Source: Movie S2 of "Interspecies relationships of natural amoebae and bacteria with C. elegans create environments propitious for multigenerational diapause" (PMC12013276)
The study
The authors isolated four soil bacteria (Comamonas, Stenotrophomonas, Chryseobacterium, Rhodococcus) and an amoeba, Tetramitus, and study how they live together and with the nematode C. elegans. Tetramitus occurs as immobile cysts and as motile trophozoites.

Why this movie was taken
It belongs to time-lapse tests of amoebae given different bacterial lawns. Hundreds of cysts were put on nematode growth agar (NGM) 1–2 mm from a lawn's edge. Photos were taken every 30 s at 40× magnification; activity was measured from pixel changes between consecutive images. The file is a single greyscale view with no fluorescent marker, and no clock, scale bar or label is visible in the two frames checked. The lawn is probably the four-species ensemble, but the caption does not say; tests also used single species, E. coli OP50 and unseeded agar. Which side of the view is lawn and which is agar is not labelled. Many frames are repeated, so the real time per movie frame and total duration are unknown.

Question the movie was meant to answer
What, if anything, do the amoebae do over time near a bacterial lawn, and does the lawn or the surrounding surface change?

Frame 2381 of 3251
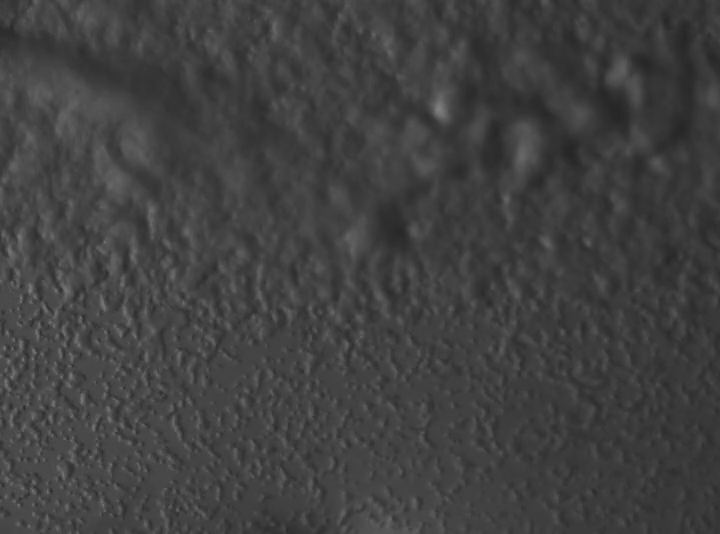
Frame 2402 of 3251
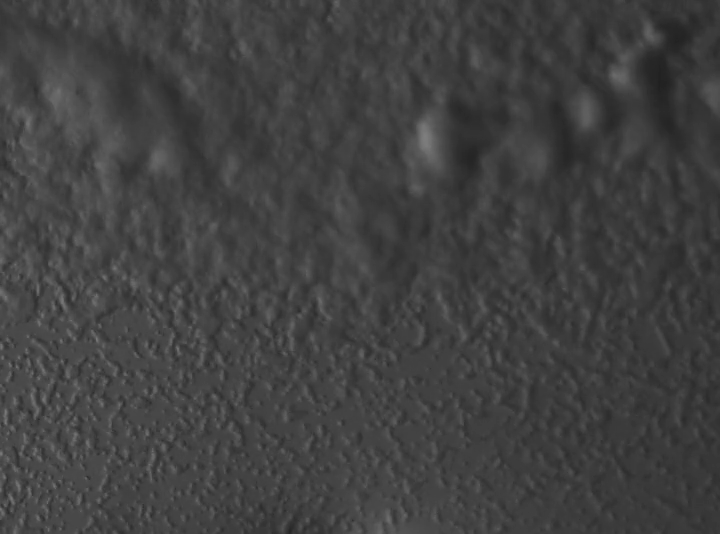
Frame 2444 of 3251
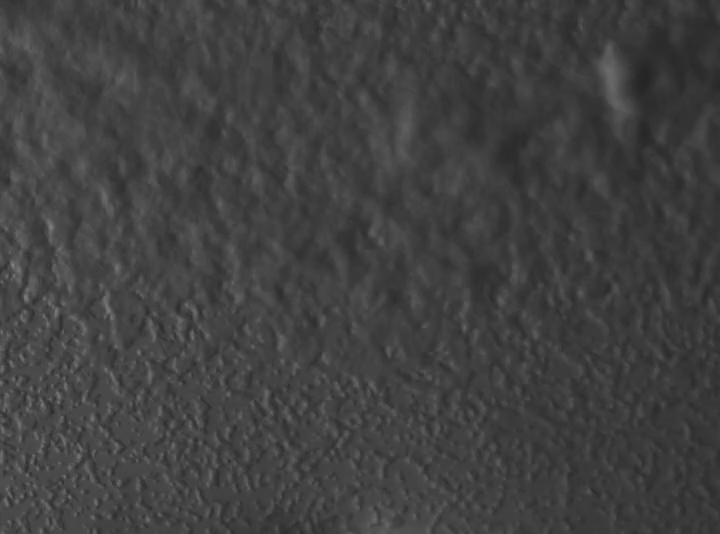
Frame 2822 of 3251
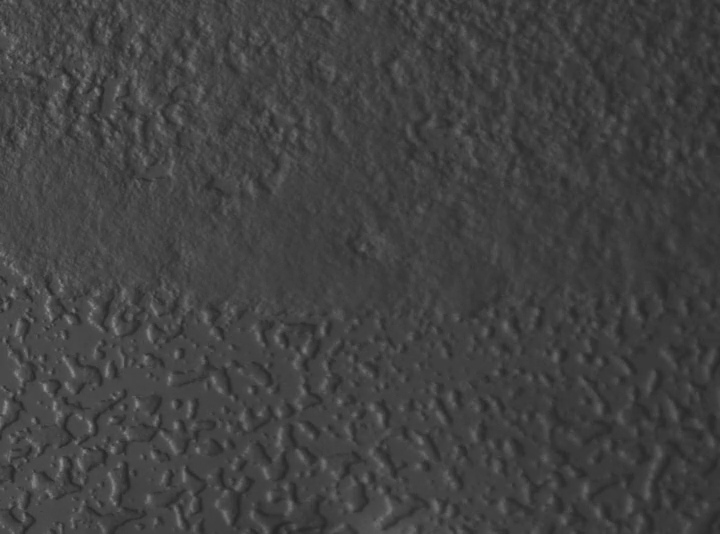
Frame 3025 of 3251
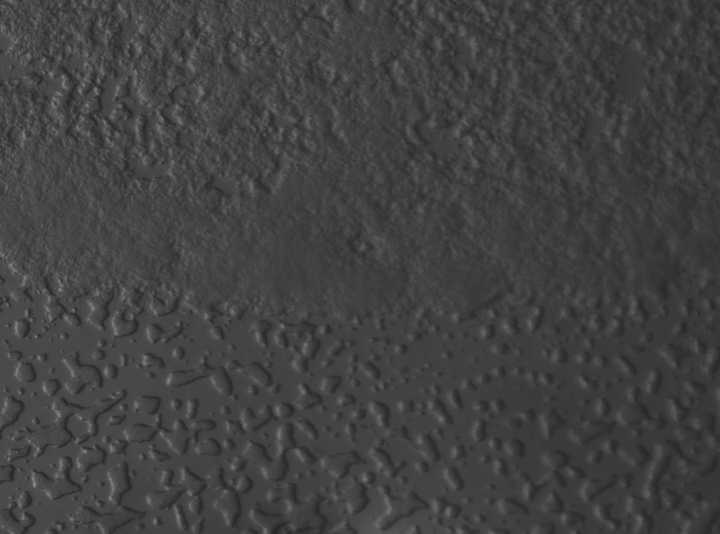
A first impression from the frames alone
Motility stops as a wave that crosses lawn and agar alike. Seen: at 2593 and 2679 the texture is still being replaced. By 2765 the crease-side clumps hold the positions they keep to 3025, while the opposite flank still rearranges until about 2870. Inference: if food alone set the time of arrest, the long-grazed agar and the thicker lawn should stop at different times, yet both stop in one spatial order. That suits a spreading shared signal, such as a diffusible encystment cue, pH change or waste product, or a drying front. Established: starvation drives encystment in other free-living amoebae. No cyst wall is resolved here.

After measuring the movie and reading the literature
Feeding amoebae stop together, left somewhat before right
In one movie, soil amoebae that have eaten through a bacterial lawn fall from peak activity to almost complete stillness, the left half of the view mostly before the right, but in patches and gradually, with no clean wave and with the cause untested.

Untested first: the cause. There is one movie and one event, with no cyst stain, bacterial measure, humidity record or refeeding test.

The arrest is real. Activity peaks near frame 2590 and falls about thirtyfold by 3100. Registration shows little shift once the texture settles, and no kept pair is identical. The left-first bias is also there: all 14 rows, and 104 of 140 left-half blocks earlier than the overall median against 29 of 140 on the right; a second measure agrees. The boundaries given were too crisp: no side was fully still at 2767 or 2869.

A clean wave is not there. Early patches sit at the top and bottom edges; later ones lie between them, at the top-left corner and on the right. From block to block, the right neighbour is later in 130 pairs and earlier in 118. A simulated 150-frame wave through the same data gives a direction score of 0.96 and plane R2 of 0.98; the real arrest gives 0.14 and 0.28, the earlier invasion front 0.83.

Three results limit this. The same wave laid over the real patches scores only 0.32, so a weak or fast wave could hide. The invasion front has a plane R2 of just 0.43. My ratio of regional spread to local wind-down cannot tell a wave from patches and is withdrawn. Conversely, random patchy maps can reach the observed left-right trend in up to 31% of cases, so even that trend may not be a spatial rule.

The first reader argued that lawn and agar stop in one order. I find no consistent difference: lawn later in 13 of 20 columns by one measure, 8 of 20 by the other. That fits a shared cue, but also cells moving between zones. The matching profiles are not evidence, as shifted ones match as strongly. Brightness follows position so closely (rho -0.95) that a light or drying gradient cannot be separated.

I favour food exhaustion with local variation, at about even odds. The lawn had just broken up, and edible lawns end in an activity plateau. The local-food test is only suggestive (P 0.08) and agar crowding predicts nothing; Acanthamoeba without food kept moving for 12 h.

The source paper plots the arrest per plate (Fig. S2B) and shows cyst patches (Figs 1A, 7A). Only the spatial order is left as new, and one movie does not establish it.

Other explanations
1. Shared diffusible cue, about 20% in all: a field-wide cue about 15%, a travelling one about 5%. For: lawn and agar show no consistent order; their column profiles correlate at 0.64-0.72. Against: shifted profiles reach |r| 0.90-0.95; no common direction. No conditioned-medium test.
2. Drying, light or another left-right physical gradient, about 15%. For: the brighter side stops first. Brightness and x are almost the same variable (rho -0.95); given either, the other adds nothing (partial rho 0.12 and -0.07), so this cannot be separated. Against: nothing direct; no humidity or lamp record.
3. Density or clumping alone, about 10%. For: stronger final relief goes with earlier arrest (rho -0.62 to -0.74). Against: relief is also greater on the bright side; cause and consequence cannot be separated.
4. Optics shaping the map, about 5%; optics causing the arrest, under 2%. For: the right side is about half as sharp, and lawn sharpness rises during the event; apparent shift of 1.65 px summed over 2593-2653, where changing texture makes registration unreliable. Against: shift is at most 0.3 px in each later interval and 0.2 px after 2850; no identical kept pairs; two measures agree on the bias.

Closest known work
PMC12013276 (source, opened): nearest; same organism and assay, arrest as an activity plateau. Left over: the spatial order of stopping.
PMC8398851 (opened passages): Acanthamoeba ATCC 30461 on E. coli lowered its movement over time, which its authors suggest may reflect falling bacterial concentration; neither strain stopped within 12 h. Same link of feeding to slowing; differs in lineage, no full arrest, no spatial map.
PMC3207821 (opened passages): secreted factor lowers Dictyostelium migration as density rises, with no self-organised territories detected. Precedent for a field-wide cue; different amoeba, in liquid medium, growing.
PMC9283445 (opened passages): synchronous starvation encystment of Acanthamoeba in liquid.
PMC9806144 (opened passages): Acanthamoeba aggregates and encysts on lens materials; surface-triggered.
PMC10056890 (search abstract only): polyphosphate as a density signal in Dictyostelium.
No spatial encystment wave turned up in 7 searches; absence from these searches is weak evidence.

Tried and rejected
Plane, quadratic (R2 0.35-0.41) and point-source (0.25-0.31) fits; quadratic reaches 0.61 within the lawn rows, compatible with the early top-centre patch and not a one-way sweep. Spread/wind-down ratio dropped as evidence after planted waves. Lawn-agar profile match not significant. Residual relief on agar not significant (P 0.15-0.25). Agar crowding time null. Clump width by autocorrelation unchanged during arrest; bare area 0 to 0.04. Movie S1 difference map could not separate still from moving cells. Real-time speed not computed: time per movie frame unknown.

